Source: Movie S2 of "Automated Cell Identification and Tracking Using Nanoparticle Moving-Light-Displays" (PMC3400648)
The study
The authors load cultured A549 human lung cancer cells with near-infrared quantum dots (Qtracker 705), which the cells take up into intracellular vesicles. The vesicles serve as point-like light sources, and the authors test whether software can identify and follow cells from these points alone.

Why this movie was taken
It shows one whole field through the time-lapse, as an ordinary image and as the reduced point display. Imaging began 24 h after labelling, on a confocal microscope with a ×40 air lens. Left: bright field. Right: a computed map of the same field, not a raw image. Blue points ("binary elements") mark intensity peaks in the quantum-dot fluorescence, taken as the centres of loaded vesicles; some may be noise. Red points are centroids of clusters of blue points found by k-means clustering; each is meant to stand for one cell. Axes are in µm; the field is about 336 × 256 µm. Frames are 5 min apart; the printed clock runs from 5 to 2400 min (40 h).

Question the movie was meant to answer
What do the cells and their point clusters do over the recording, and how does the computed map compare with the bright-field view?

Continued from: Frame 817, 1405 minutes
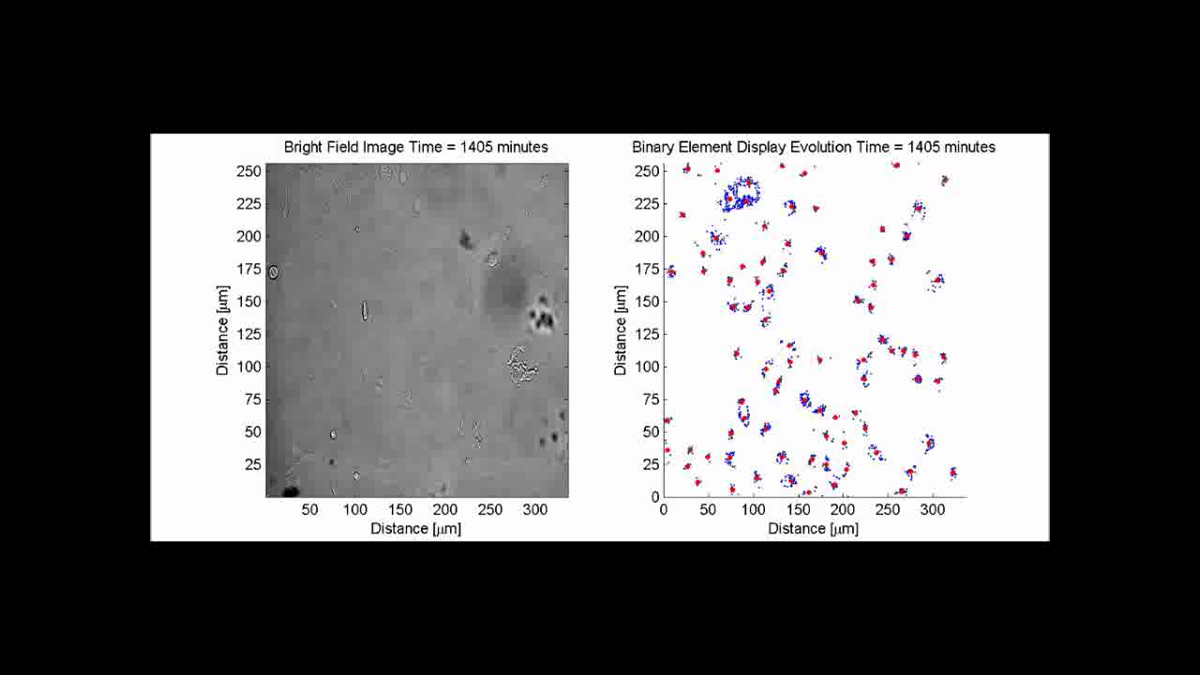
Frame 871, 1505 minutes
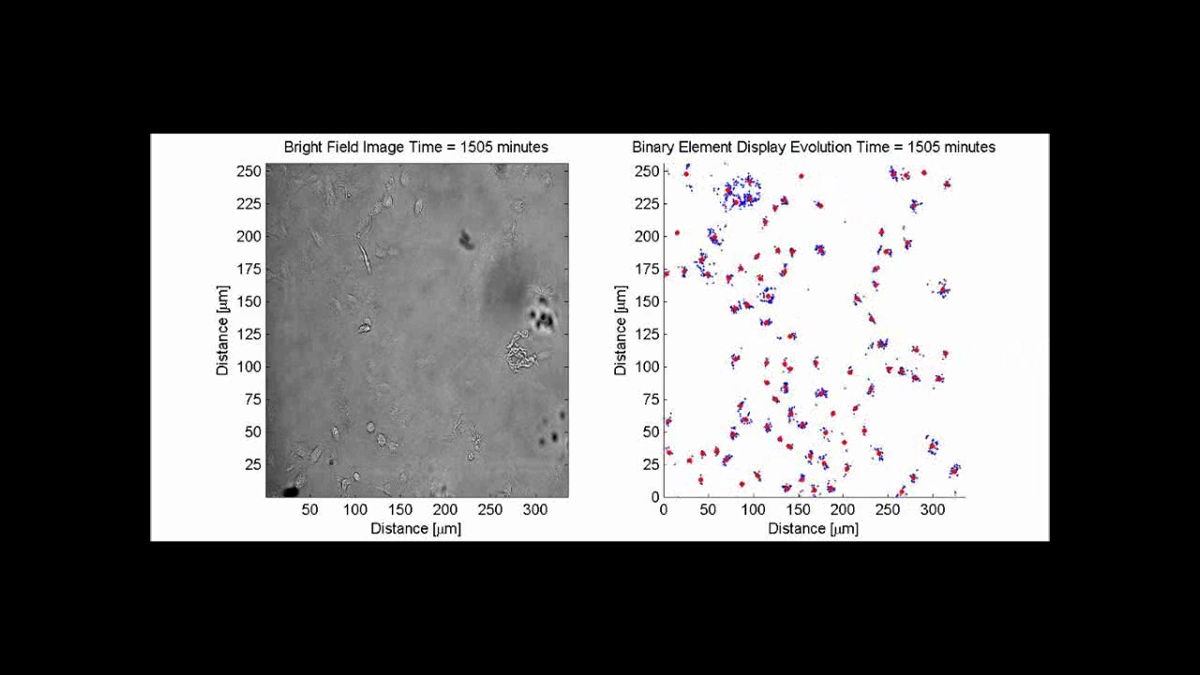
The division wave continues, with at least six more births. The rounded cell I flagged at the left edge parts into two clusters by 1420 minutes, about 20 µm apart at 1505. Below the centre, a densely loaded, ring-bearing cell rounds at 1420 and forms an adjoining pair by 1430–1435; each daughter cluster takes roughly half the points, and the two end about 16 µm apart. In the upper field left of centre, one cell rounds at 1470 and splits by 1480; above it, a ring-bearing cell collapses its ring as it rounds at 1480–1490 and is a pair with two clusters by 1505. A fifth, in the lower field, is compact at 1485 and two by 1505. Right of centre, one rounded cell at 1405–1410 becomes two equal, smaller bodies by 1430, as expected of cleavage, yet two clusters merely draw together there and separate, so the centroid count does not register it. Another birth near the bottom edge is only probable. Centroids reach about 94.

The large ring spreads and fills with scattered points without dividing, suggesting vesicle redistribution or a focus change.

A bright, thread-like body appears by about 1480 in the upper field and no cluster follows it. It lies where no cell was seen shortly before, so it is probably drifting debris.

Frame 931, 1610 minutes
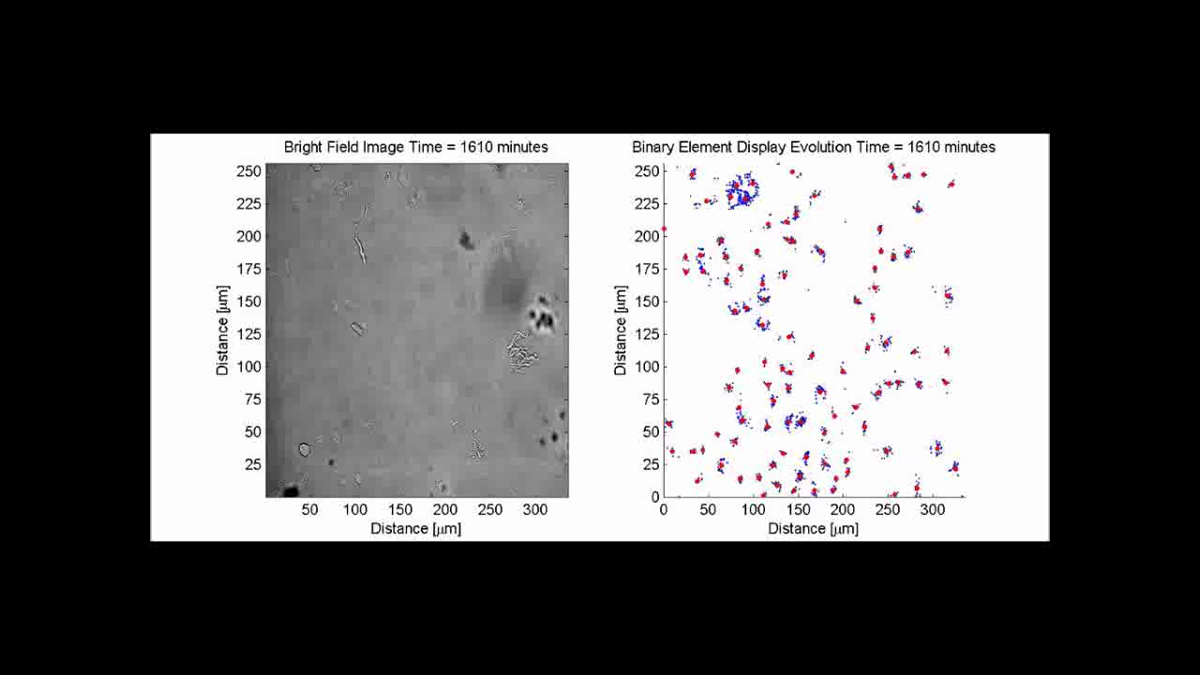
The division wave is tapering but not over, with centroids now about 100. Left of centre, a cell rounds up and shifts about 10 µm by 1540 minutes, then forms an adjoining pair at 1550–1555. Its points keep one centroid until about 1590 and form two clusters roughly 15 µm apart by 1610. The map therefore lags cytokinesis by some 40 minutes, probably until the daughters spread far enough to separate their vesicles. At upper left, a broad oval cell carries a plate-like line across it at 1565–1570, perhaps the metaphase chromosomes, becomes two refractile bodies at 1585 and has two centroids by 1595, a clear birth. Right of centre, a loose vesicle group stretches sideways at 1520 and forms two clusters by 1540, now about 20 µm apart; bright field shows no rounding there, so these could equally be two spread cells parting.

The reverse also occurs: two upper-field clusters draw from about 15 to 5 µm apart, as if cells came into contact.

The large ring clears its centre again, undivided. At lower left, a newly rounded cell may be entering mitosis. The thread-like body pivots near one spot with no lasting cluster, so it is probably loosely caught debris.

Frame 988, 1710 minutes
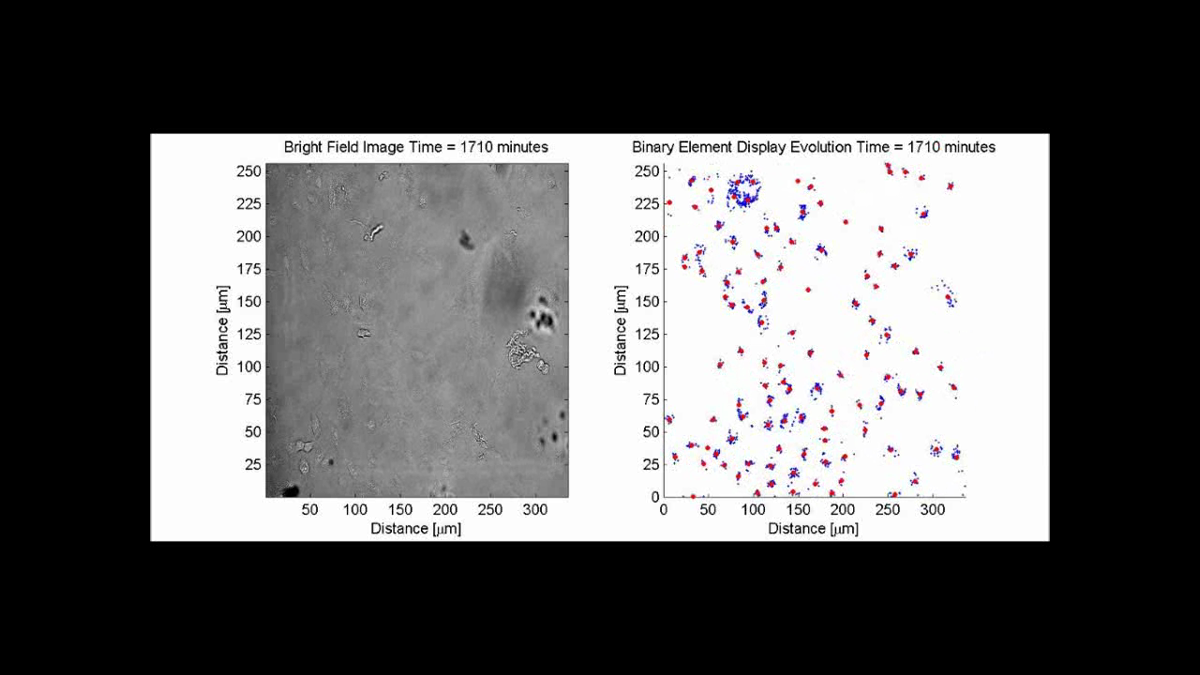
The division wave still smoulders in this interval, and centroids approach 110. At lower left, the cell I flagged as rounded becomes an adjoining pair by 1640 minutes. Two centroids already lay there beforehand and separate to about 20 µm by 1710, so their number never registers the birth. A neighbour rounds at 1625 and is also paired by 1640, its vesicles drawn into a string, but another cell crawls close by and makes its daughters hard to assign. Left of centre, two cells follow each other: one is sharply rounded by 1680 and its cluster has become two about 10 µm apart by 1710, while the next rounds at 1690 and looks paired at 1695 but keeps one cluster. A cell against the clump on the right is rounded at 1695–1705 and a clear pair at 1710, still with one centroid, so there the map lags the birth.

Two new centroids in open gaps sit on isolated points that have not moved for 100 minutes, so they are probably noise. The large ring reopens, still undivided. The refractile thread swings round between 1655 and 1680 without any cluster following, again favouring loose debris.

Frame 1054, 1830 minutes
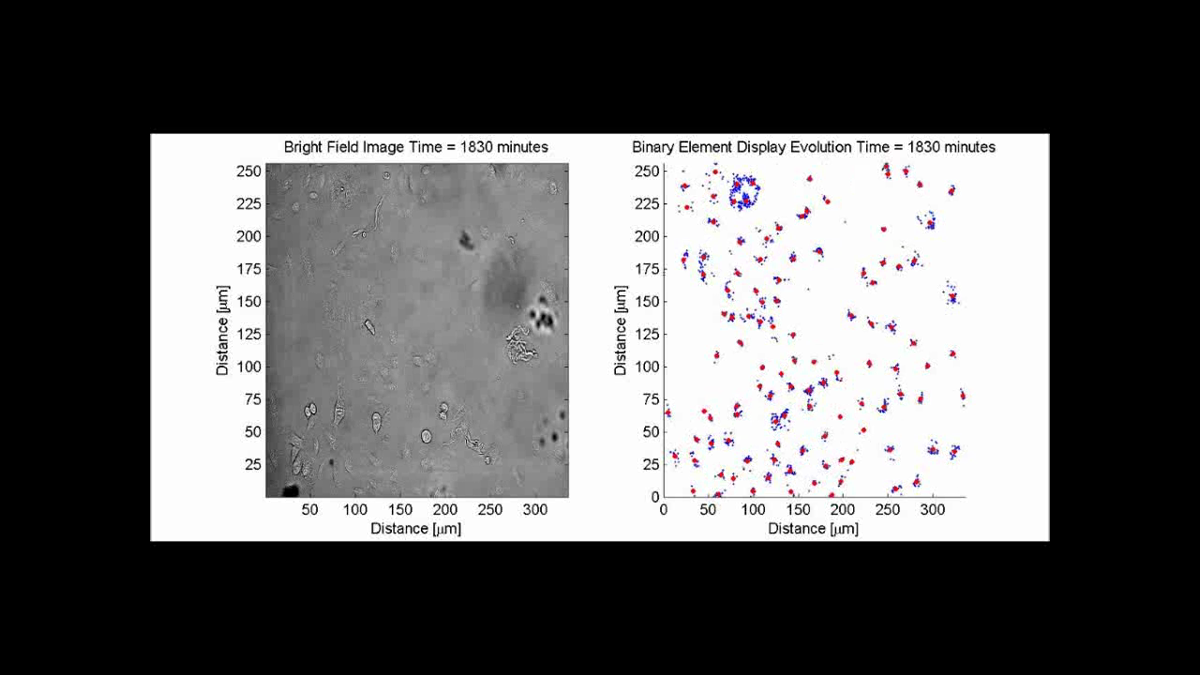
The population is still dividing. At lower left, a teardrop-shaped crawling cell retracts its tail, is sharply rounded at 1810–1820 minutes and is an adjoining pair at 1830. Adhesion and polarity are thus given up shortly before cleavage. The pair still has a single cluster; the second cluster about 8 µm away was there at 1800 and belongs to an elongated cell just below. Near the centre, another teardrop-shaped cell rounds at 1760 and is paired at 1775. The bodies then separate, yet the few points over one daughter have no centroid at 1830. A pair in the lower field right of centre also keeps one centroid at 1830, so late, poorly loaded divisions often go unrecorded. A rounded neighbour with one compact cluster may be in mitosis. Two clusters beside it close from about 20 to 10 µm apart around one large oval cell, so contact or oversplitting is possible.

Left of centre, two clusters converge over a rounded body at 1795, then part without changing the count.

The large ring remains undivided. The two isolated centroids I called noise vanish by 1735. In the upper field the refractile thread now looks longer because two curved segments meet at a bead. They keep their shape as they turn and carry no cluster of their own, so they remain probable debris.

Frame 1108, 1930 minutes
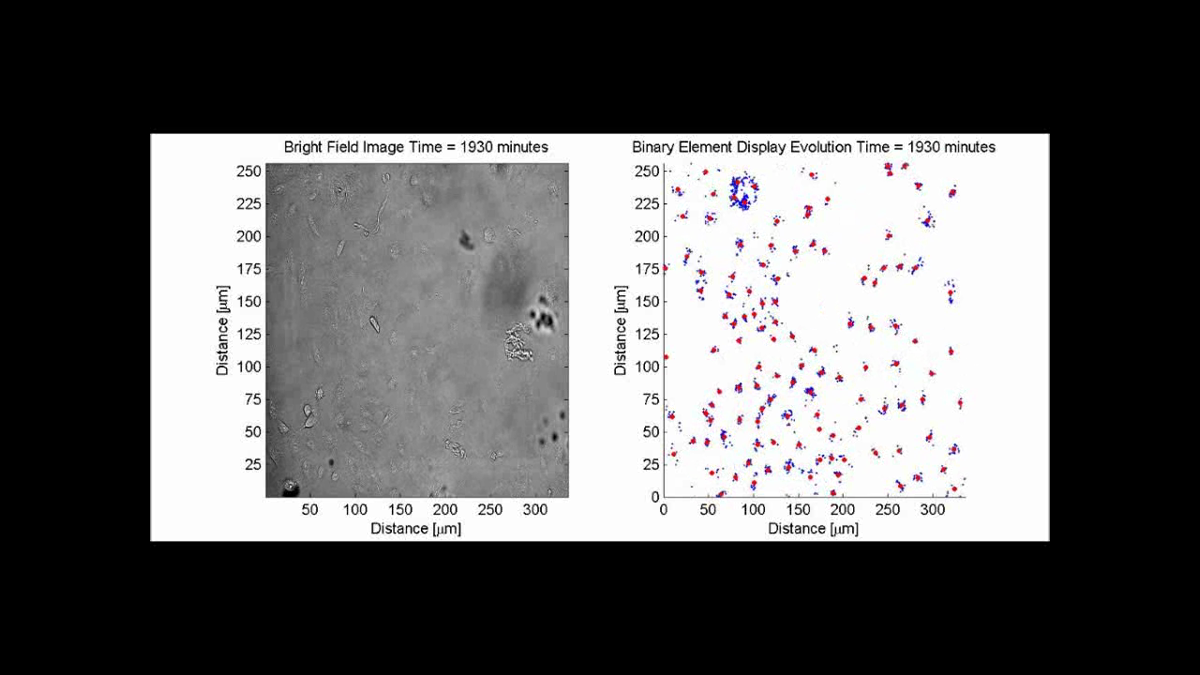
A further cluster of divisions finishes and daughters respread. In the upper field a cell is sharply rounded at 1845–1850 minutes, waists at 1855 and is an adjoining pair by 1865; its vesicles form two clusters about 14 µm apart at 1930. In the lower field right of centre, another rounds at 1845 and is dividing by 1855, but its vesicles only stretch sideways at 1880 and have two centroids by 1900. These daughters then reach about 26 µm apart, again showing the map trailing the cell. The rounded neighbour I flagged is a clear pair at 1840, yet has two clusters only by 1880. Two more births are plain: left of centre in the lower field a rounded cell is paired at 1845 and has two clusters by 1860, and near the dark specks at lower right a cell rounds at 1865 and is a pair with two clusters at 1875. There the map keeps up.

The teardrop cell's daughters stay rounded together until about 1880, then lengthen and part, probably as adhesions re-form; they gain separate centroids only around 1900. Below them, two elongated bodies joined by a narrow waist at 1915 are separate by 1930, either sisters or touching neighbours.

The two clusters around the large oval cell move about 20 µm apart, favouring two cells over oversplitting. The large ring remains undivided.

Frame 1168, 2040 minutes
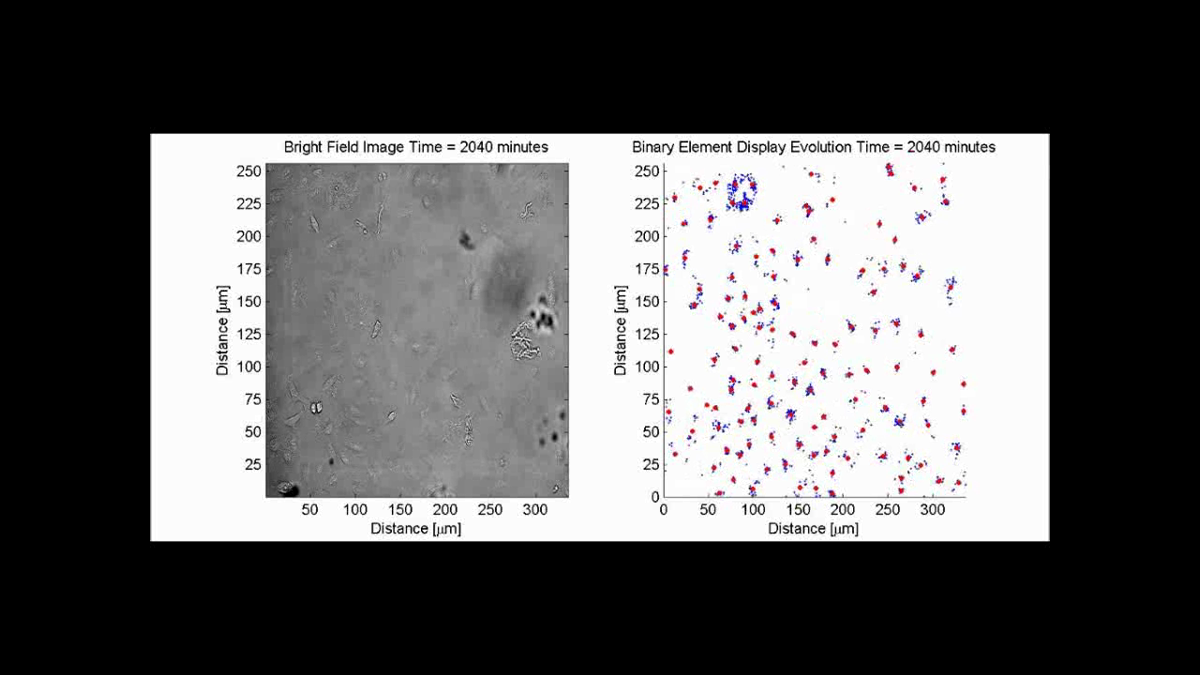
The cells continue to divide while earlier daughters regain polarity. At lower left, births crowd together. One cell is sharply rounded at 2000–2010 minutes and a pair at 2020; another at the left edge rounds beside it at 2000 and shows two bodies at 2020; a third is rounded at 2020–2030 and an adjoining pair at 2040. Near the third, two nearly pointless centroids have sat since two cells lay side by side there before 1990, so their presence does not mean that the map caught the birth. At upper right, one oval cell at 1985 is two bodies with two clusters by 2000, about 17 µm apart at 2040, a clear division.

Near the centre, the daughter born around 1775 that had no centroid gains one from about 1945, probably because its few points finally lie far enough from its sister's.

The teardrop cell's daughters and their neighbours stretch out long processes by 1970–2000, then fade in bright field, probably as they flatten.

In the lower field left of centre, a loop of vesicles tightens between 1985 and 2040 over a small refractile oval cell, possibly entering mitosis. The large ring stays undivided, although a short string of vesicles reaches into its cleared centre from 1970, suggesting local redistribution or a focus change.

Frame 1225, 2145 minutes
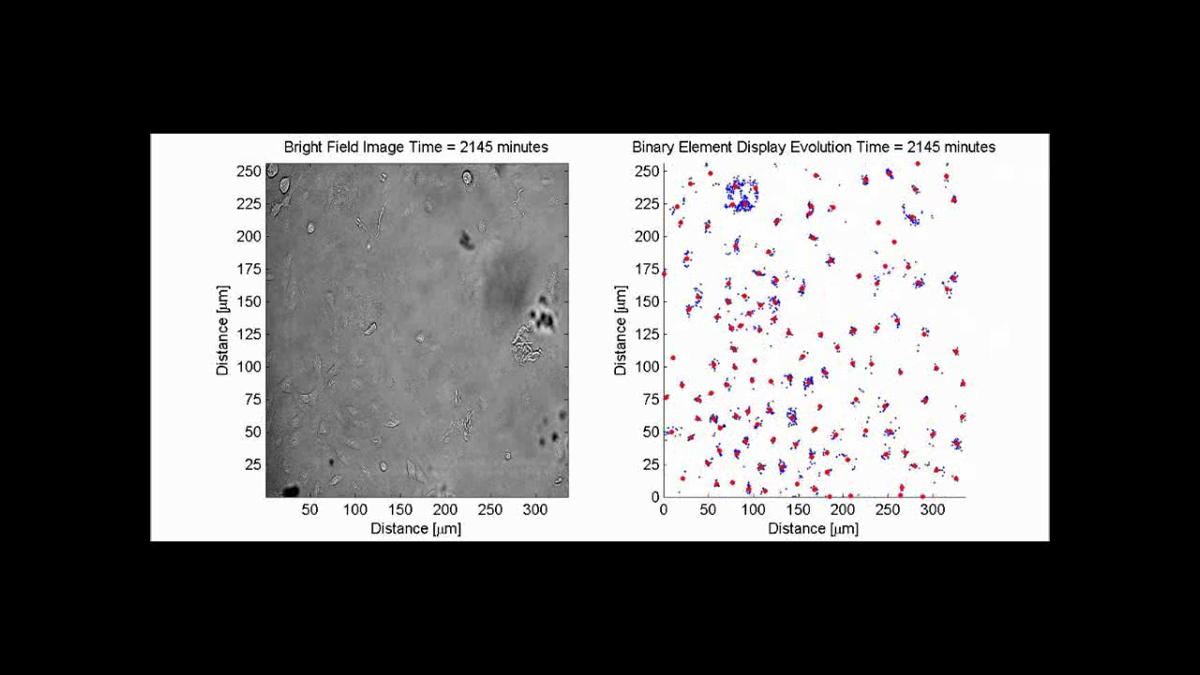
The latest daughters are flattening back onto the dish while other cells round up. At lower left, the newborn pair stays rounded and adjoining until about 2085 minutes, then loses contrast by 2110, as expected when daughters rebuild adhesions and spread. In the upper left, an elongated cell rounds by 2095 and is still rounded with one cluster at 2145, so it may be in mitosis.

Nearer that corner, a teardrop-shaped cell with a thin tail at 2085 is sharply rounded at 2095–2105, becomes two joined bodies at 2115 and two elongating daughters about 15 µm apart by 2125, a clear division. Two sparse centroids already sat there at 2085, so the map gives no sign of this birth. By 2145 two more cells are rounded beside these daughters, one at the edge, and may be entering mitosis. A rounded cell near the top edge has a matching, sparse cluster.

The tightened vesicle loop I flagged in the lower field reopens without dividing, which weakens the mitosis reading. The large ring is also undivided, with more points inside it, suggesting redistribution or a focus change.

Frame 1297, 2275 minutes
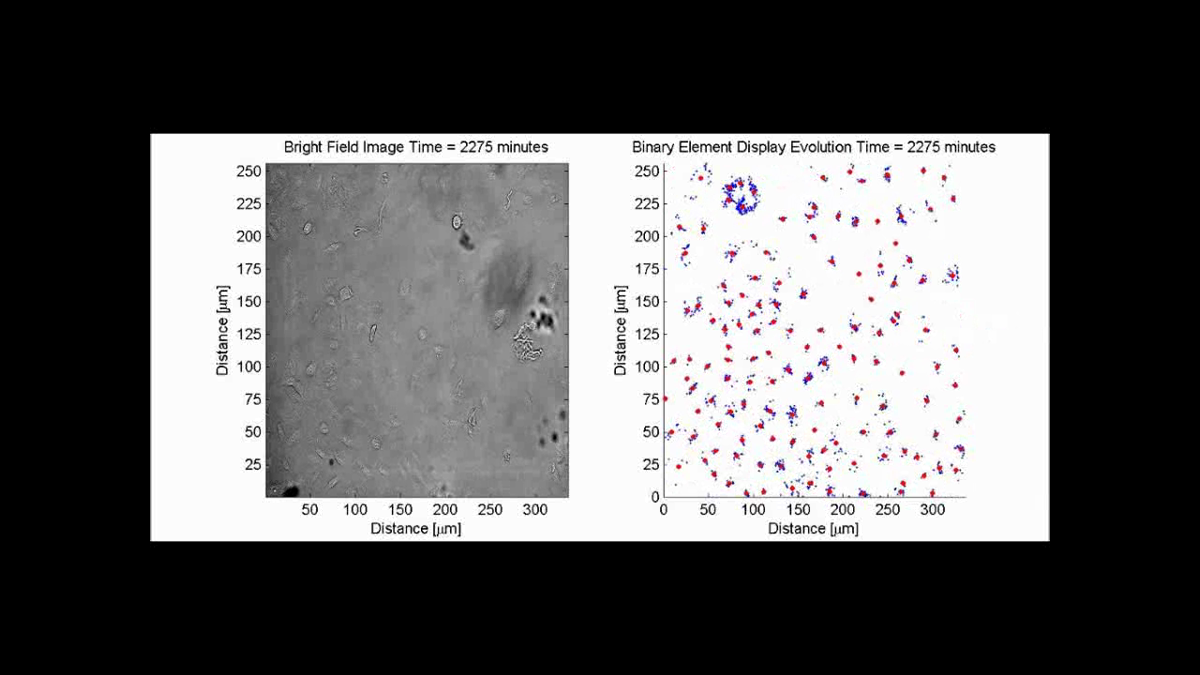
Several cells are dividing, while others stay rounded without doing so, so roundness alone does not mark mitosis. In the upper left corner, two neighbouring cells are sharply rounded at 2160 minutes and paired or two-lobed by 2180, although the frame edge partly cuts one of them. At the left edge of the upper field, a third is sharply rounded at 2220, an adjoining pair at 2230 and faded by about 2250, probably as the daughters respread. No clearly matching pair of clusters resolves any of these births; the vesicles there are scattered and few, as expected after repeated sharing between daughters.

The rounded cell from the top edge travels about 35 µm downward, roughly 16 µm/h, still rounded, and its cluster follows it. It may be weakly attached or moving in an amoeboid way; a free-floating cell would probably drift less steadily.

The upper-left cell I suspected of mitosis is still rounded and undivided after about three hours, favouring poor adhesion or mitotic delay.

Beside the debris on the right, vesicles open into a loose ring around 2230–2250, consistent with a spread cell's nucleus excluding them. The large ring remains undivided.

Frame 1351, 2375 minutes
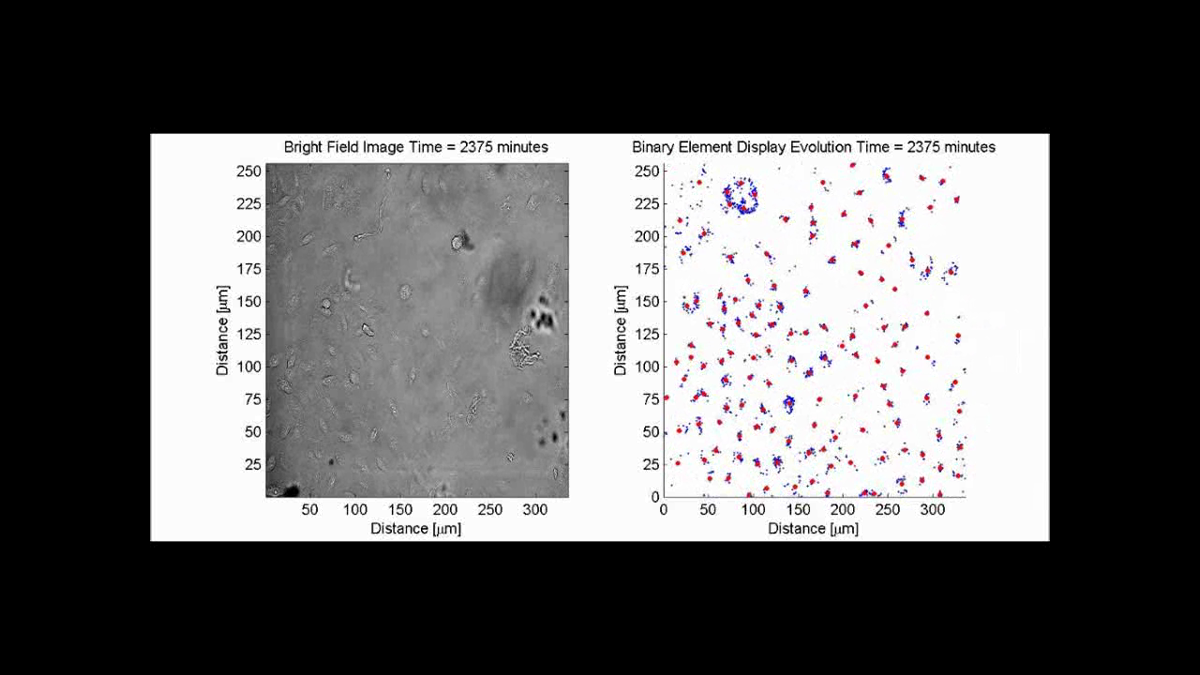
Cells keep cycling as the population grows crowded, with about 135 centroids now. In the upper left, one cell is sharply rounded at 2310 minutes and an adjoining pair at 2325, then fades by 2360, probably as the daughters respread. So few vesicles lie there that no clear pair of clusters records the birth. In the lower field right of centre, an oval, sharply outlined cell with one compact cluster at 2285–2295 is two bodies with two clusters by 2300, so there the map keeps pace. In the lower field well left of centre, two more cells divide in turn, one rounded at 2285 and paired at 2300, the other rounded at 2350 and paired at 2365; each keeps one centroid. Another cell left of centre is newly rounded at 2375 and may be dividing.

The rounded cell from the top edge moves another 17 µm or so downward with its cluster, slowing once it meets the dark debris, which probably obstructs or holds it. The persistently rounded upper-left cell lengthens, loses contrast and keeps one cluster, favouring flattening without division.

In the lower field left of centre, a heavily loaded cell draws its vesicles into a compact group, but no clear rounding matches it, so mitosis is unproven. The large ring clears its centre, still undivided.

